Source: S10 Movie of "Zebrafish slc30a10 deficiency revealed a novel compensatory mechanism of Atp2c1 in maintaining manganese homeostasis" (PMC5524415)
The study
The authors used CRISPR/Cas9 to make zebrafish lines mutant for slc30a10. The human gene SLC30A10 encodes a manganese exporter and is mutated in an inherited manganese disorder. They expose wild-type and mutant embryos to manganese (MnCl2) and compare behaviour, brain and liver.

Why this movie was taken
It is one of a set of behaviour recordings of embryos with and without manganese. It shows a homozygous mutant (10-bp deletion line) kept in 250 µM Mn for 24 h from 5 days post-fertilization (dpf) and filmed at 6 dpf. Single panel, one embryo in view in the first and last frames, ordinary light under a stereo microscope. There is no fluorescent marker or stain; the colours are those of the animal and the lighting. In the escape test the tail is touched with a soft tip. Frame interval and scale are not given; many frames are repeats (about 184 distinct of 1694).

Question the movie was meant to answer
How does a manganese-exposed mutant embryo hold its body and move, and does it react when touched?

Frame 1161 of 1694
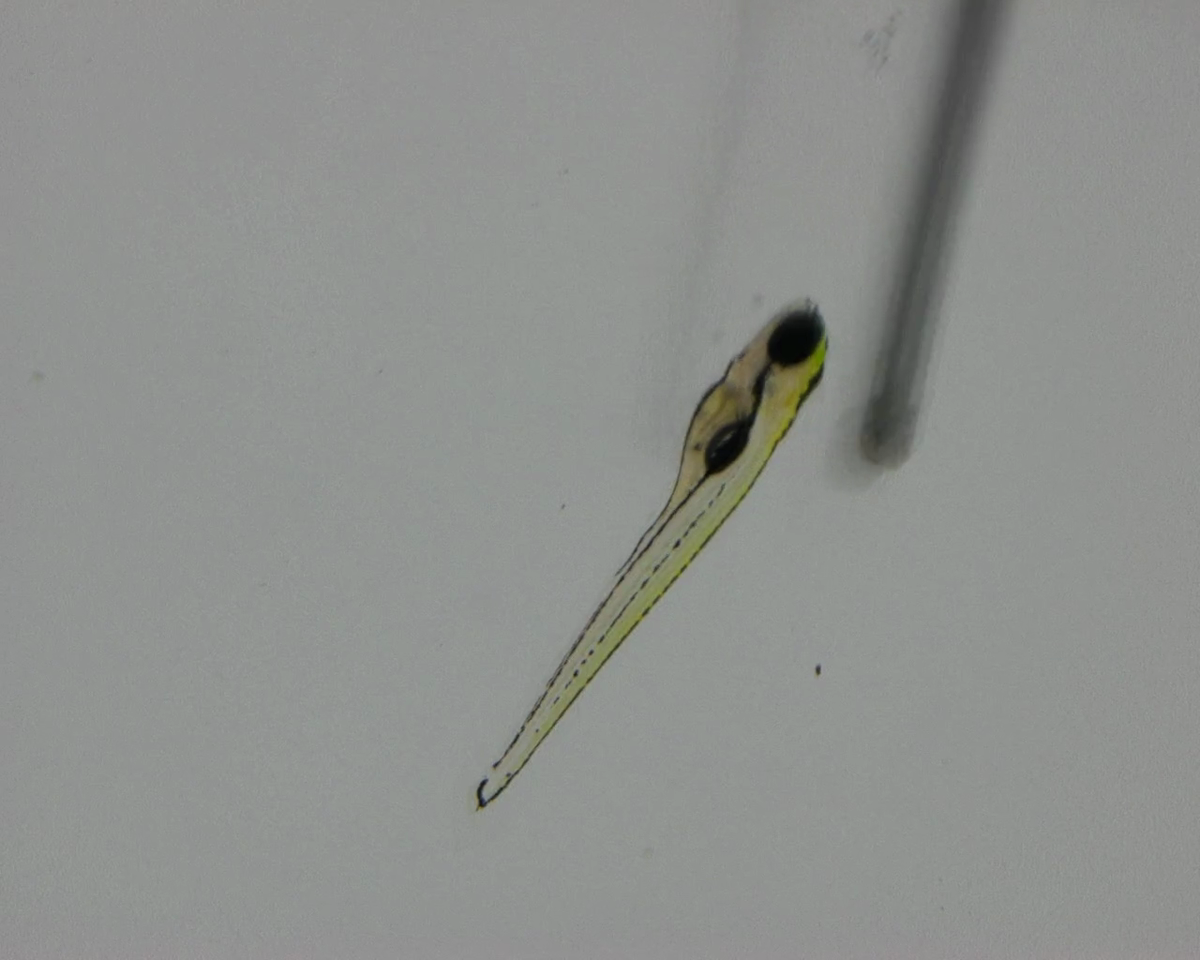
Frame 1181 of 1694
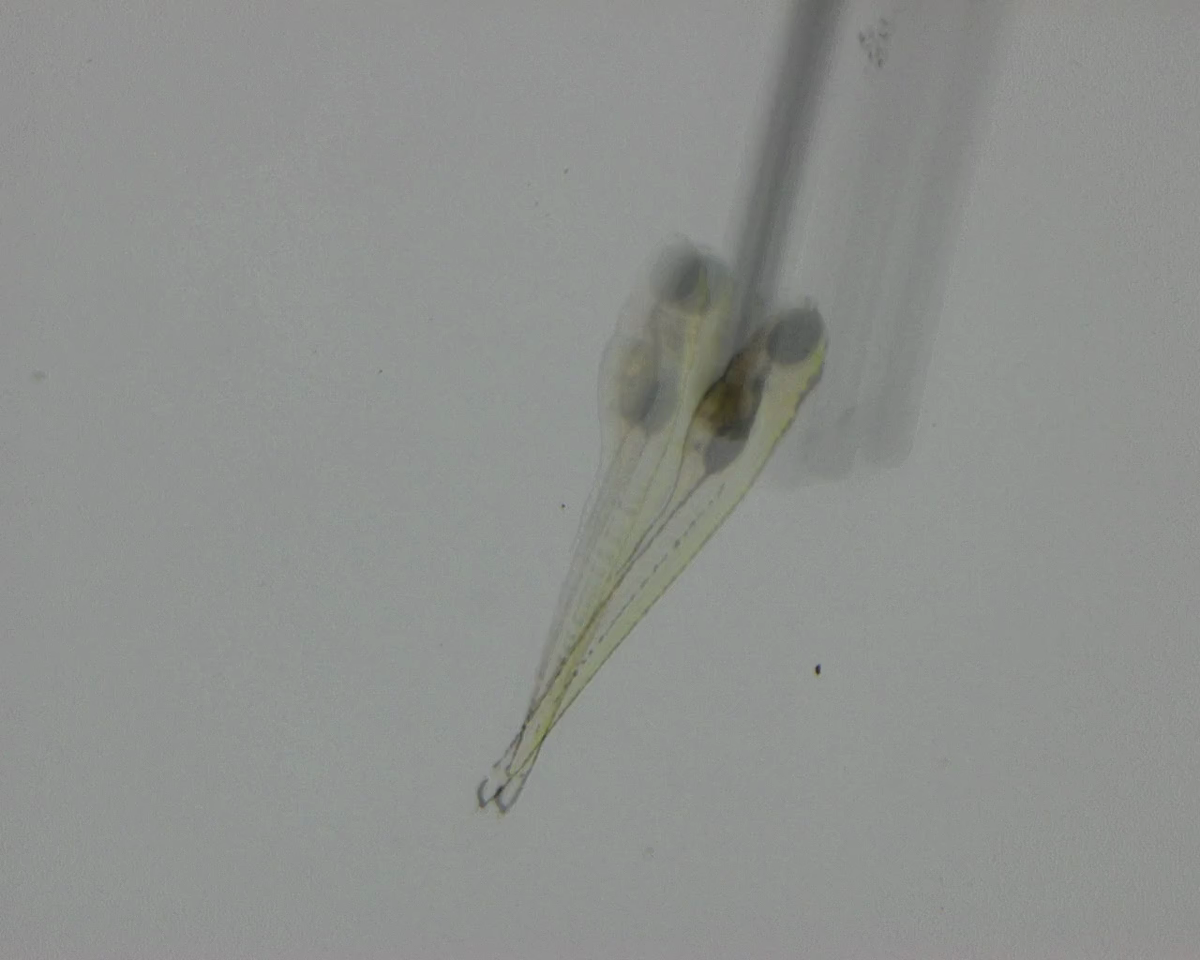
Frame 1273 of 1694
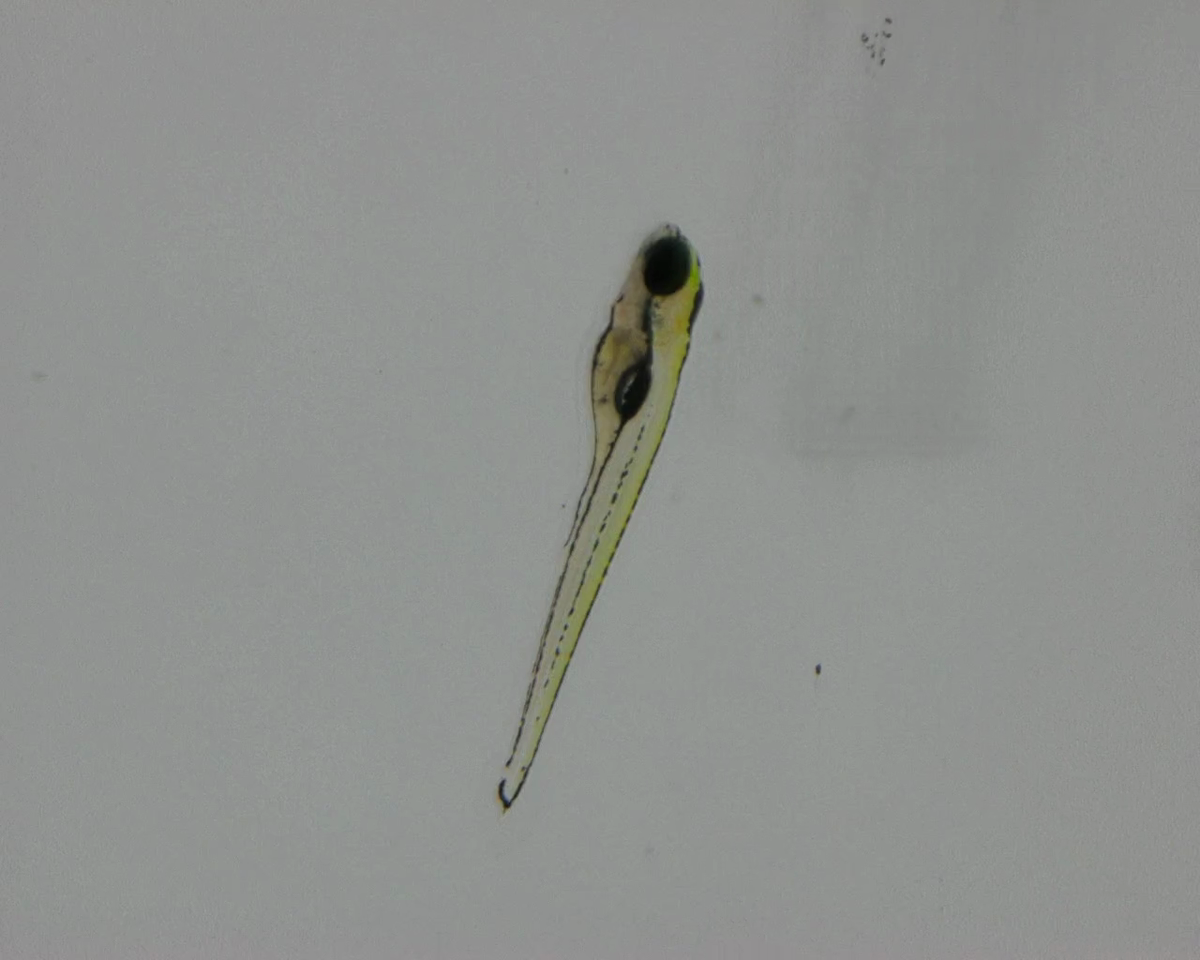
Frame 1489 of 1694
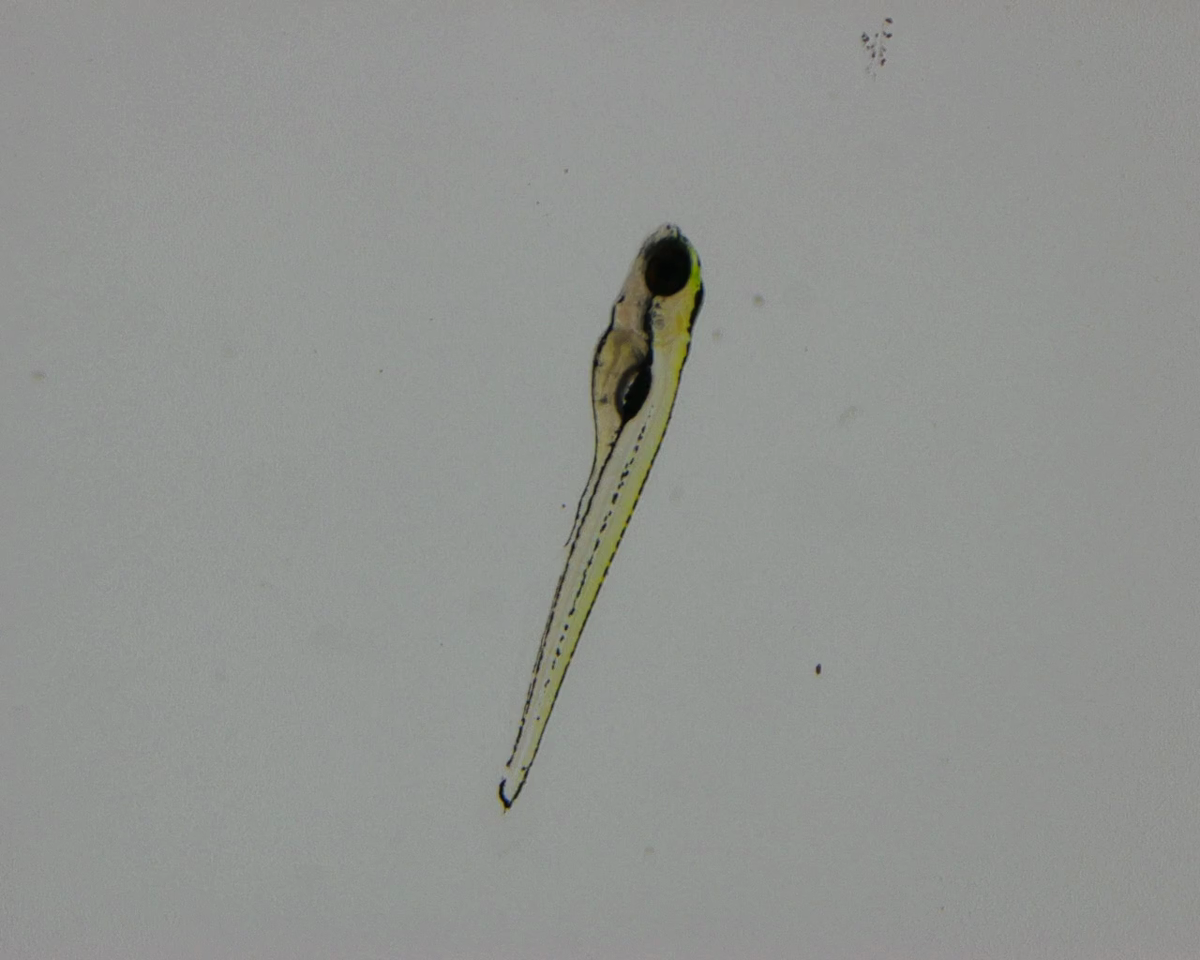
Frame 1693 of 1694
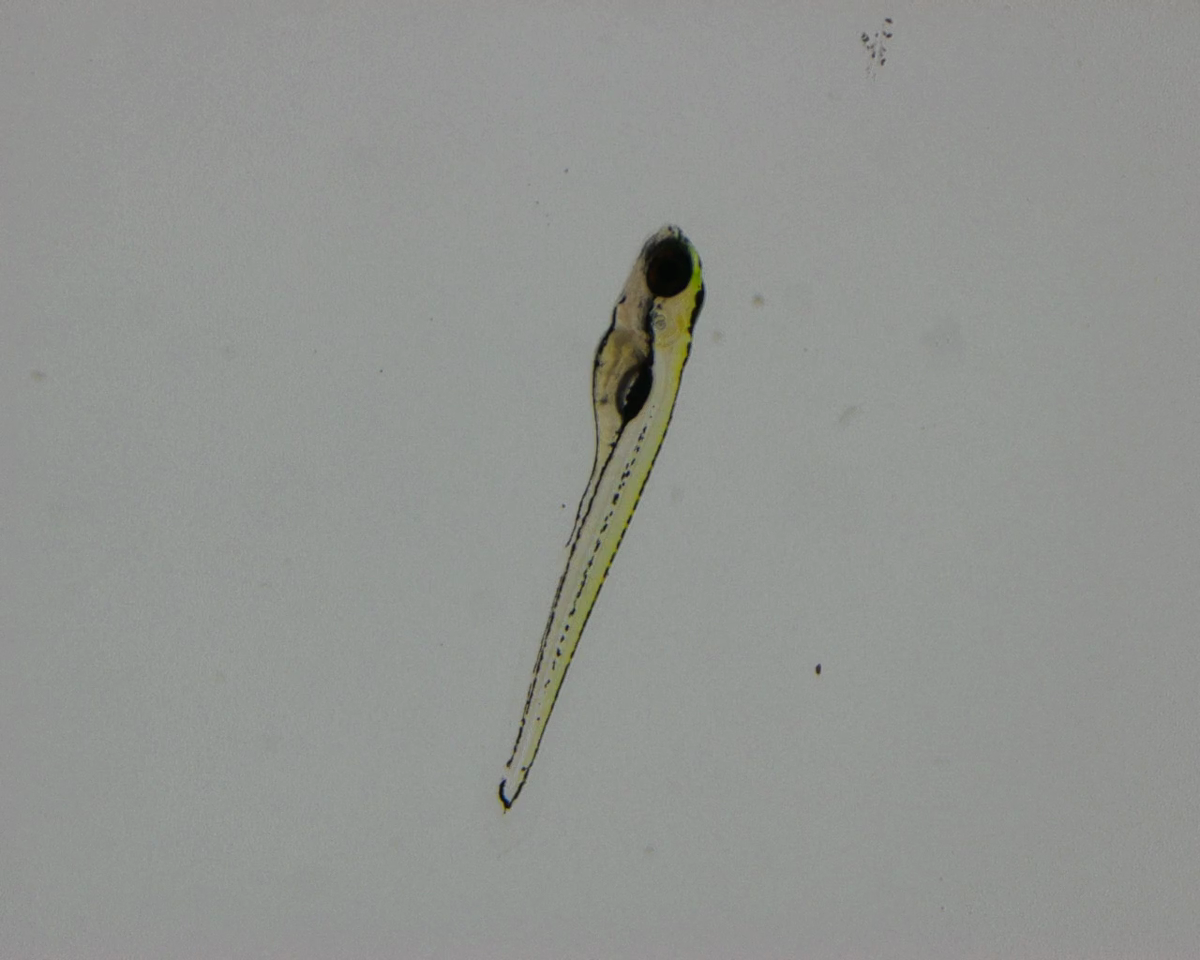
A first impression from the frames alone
The heart keeps beating while swimming muscle stays silent. Seen: earlier notes record a regular throat pulse while eye, swim bladder, trunk and tail tip hold position after the tool has left, with no swim bout or righting. Known: the larval heartbeat is paced within the heart, whereas swimming needs hindbrain and spinal drive plus working skeletal muscle. Inference: the state is a selective loss of motor drive or skeletal muscle response rather than death. Milder systemic illness is not excluded.

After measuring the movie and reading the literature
Heart still beats in an unresponsive fish larva
One manganese-exposed mutant zebrafish larva that lies on its side and does not swim when poked still has a regular throat pulse, almost certainly its heart, so it was alive, but the film cannot tell whether nerves, muscles or general health had failed.

The boldest claim kept is small: one of one larva in this movie, on its side and unresponsive to pokes, has a regular throat pulse, so it was alive. Missing tests first. Nothing here records nerve activity, stimulates muscle, follows this larva after washout or gives a control heart rate. The pulse was not found in the same larva's pre-tool view or in S6.

Where it is seen, it is clear. Once repeated frames are removed and the head is registered, the strongest fast change sits just in front of the liver, repeating every five images for about seven cycles, beyond all 500 time-shuffles. Neighbouring spots change in opposite sense. The compression pulse is slower and shows at the eye. Some control patches hold weak power near the same rate, and the change is in brightness, not specifically redness. In S9, one throat patch of nine shows a similar rate (0.219 against 0.207). A heartbeat is the likely source, about 93%. Its rate per minute cannot be given.

The body drifts less than two pixels over 400 frames, while the same tracker reads 10-14 pixels in S6 and S9. S9 has the same dose, so silence is not the rule for these mutants: 0 of 2 other close-ups are still. Nor is stillness alone abnormal: exposed wild types in S7 are nearly still for about 500 frames before the tool, and the tool lies beside one for over 100 frames before it darts off. Better evidence comes earlier in S10, where the straight body pivots passively, is rolled onto its side and does not right itself.

The cause is untested. The first reader infers a selective loss of motor drive or muscle response. A beating heart excludes death, not systemic illness. The paper's own Fig 5A, which I had not opened before, plots only about 55% survival for mutants given this treatment, and Fig 3 shows liver damage; both favour a failing animal whose heart stops last. Fig 4H, with locomotion returning after transfer to buffer or chelator, and the dopaminergic and TUNEL changes favour a neural, often reversible state. I rate these about equal.

The paper reports the imbalance, lost escape, survival and rescue, and earlier work describes manganese-treated larvae floating on their sides with fewer startles and altered motor firing. Heartbeat is a routine sign of life in manganese tests. What remains new is only that this filmed larva's heart was beating.

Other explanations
1) General or terminal illness with the heart failing last, about 45%. For: survival about 55% at 250 µM and near 0 at 300 µM in mutants exposed at 5-6 dpf (Fig 5A); fatty, dark liver (Fig 3). Against: after 300 µM, about 58% of treated embryos moved normally in buffer and about 85% with chelator (Fig 4H), so the state is often reversible; that is hard to square with Fig 5A and comes from other animals.
2) Ordinary rest explains the quiet window taken alone: not excluded. For: S7 exposed wild types are nearly still for about 500 file frames before the tool, and the tool sits beside one for over 100 frames before it darts off. Against as a full account: strong pushes and lying on the side without righting.
3) Codec or repeated-frame pulse, about 3%: wrong rate and place.
4) Jaw or gill-cover movement, about 4%: signal is ventral at the liver boundary.
5) A brief twitch hidden by frame blending, about 10%: a completed escape would have moved the animal away.

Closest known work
Nearest: the source paper PMC5524415 (text opened in passages, figures above): same dose, immobility, imbalance, lost escape, survival and reversibility all reported. Left as new: only that the filmed larva had a beating heart. PMC4213728 (opened in passages): manganese-treated wild-type larvae float on their sides and startle less; innervation normal, motor-neuron bursts longer with more spikes, dopamine restores startle number. Same theme, already separates innervation from motor drive; differs in genotype, dose and still-swimming larvae; no heart passage. PMC9227717 (opened in passages; abstract): slc39a14 mutants, manganese locomotor defects; no heart passage. PMC11084468 (opened in passages): lack of heartbeat used as a routine lethality endpoint in manganese-exposed larvae. PMC10144378 (abstract only): motor bioassay for paralytic toxins.

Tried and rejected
Raw variance maps: edge drift dominates. First registration script failed. Tool-present segment: swamped by the tool. Pre-tool pulse: not found. S6 pulse: not found. S9: not separable by local registration, one throat patch after regressing out body motion (9 patches tried, so a chance pass is possible, though its place was the expected one). S9 body tremor at 0.404 cycles per image does not match the S9 throat rate of 0.219; whether they are related is left open. Heart rate in Hz: the S4 clock cannot be carried to S10. Redness pulse: not supported. Literature searches on manganese and larval heart rate: nothing closer.

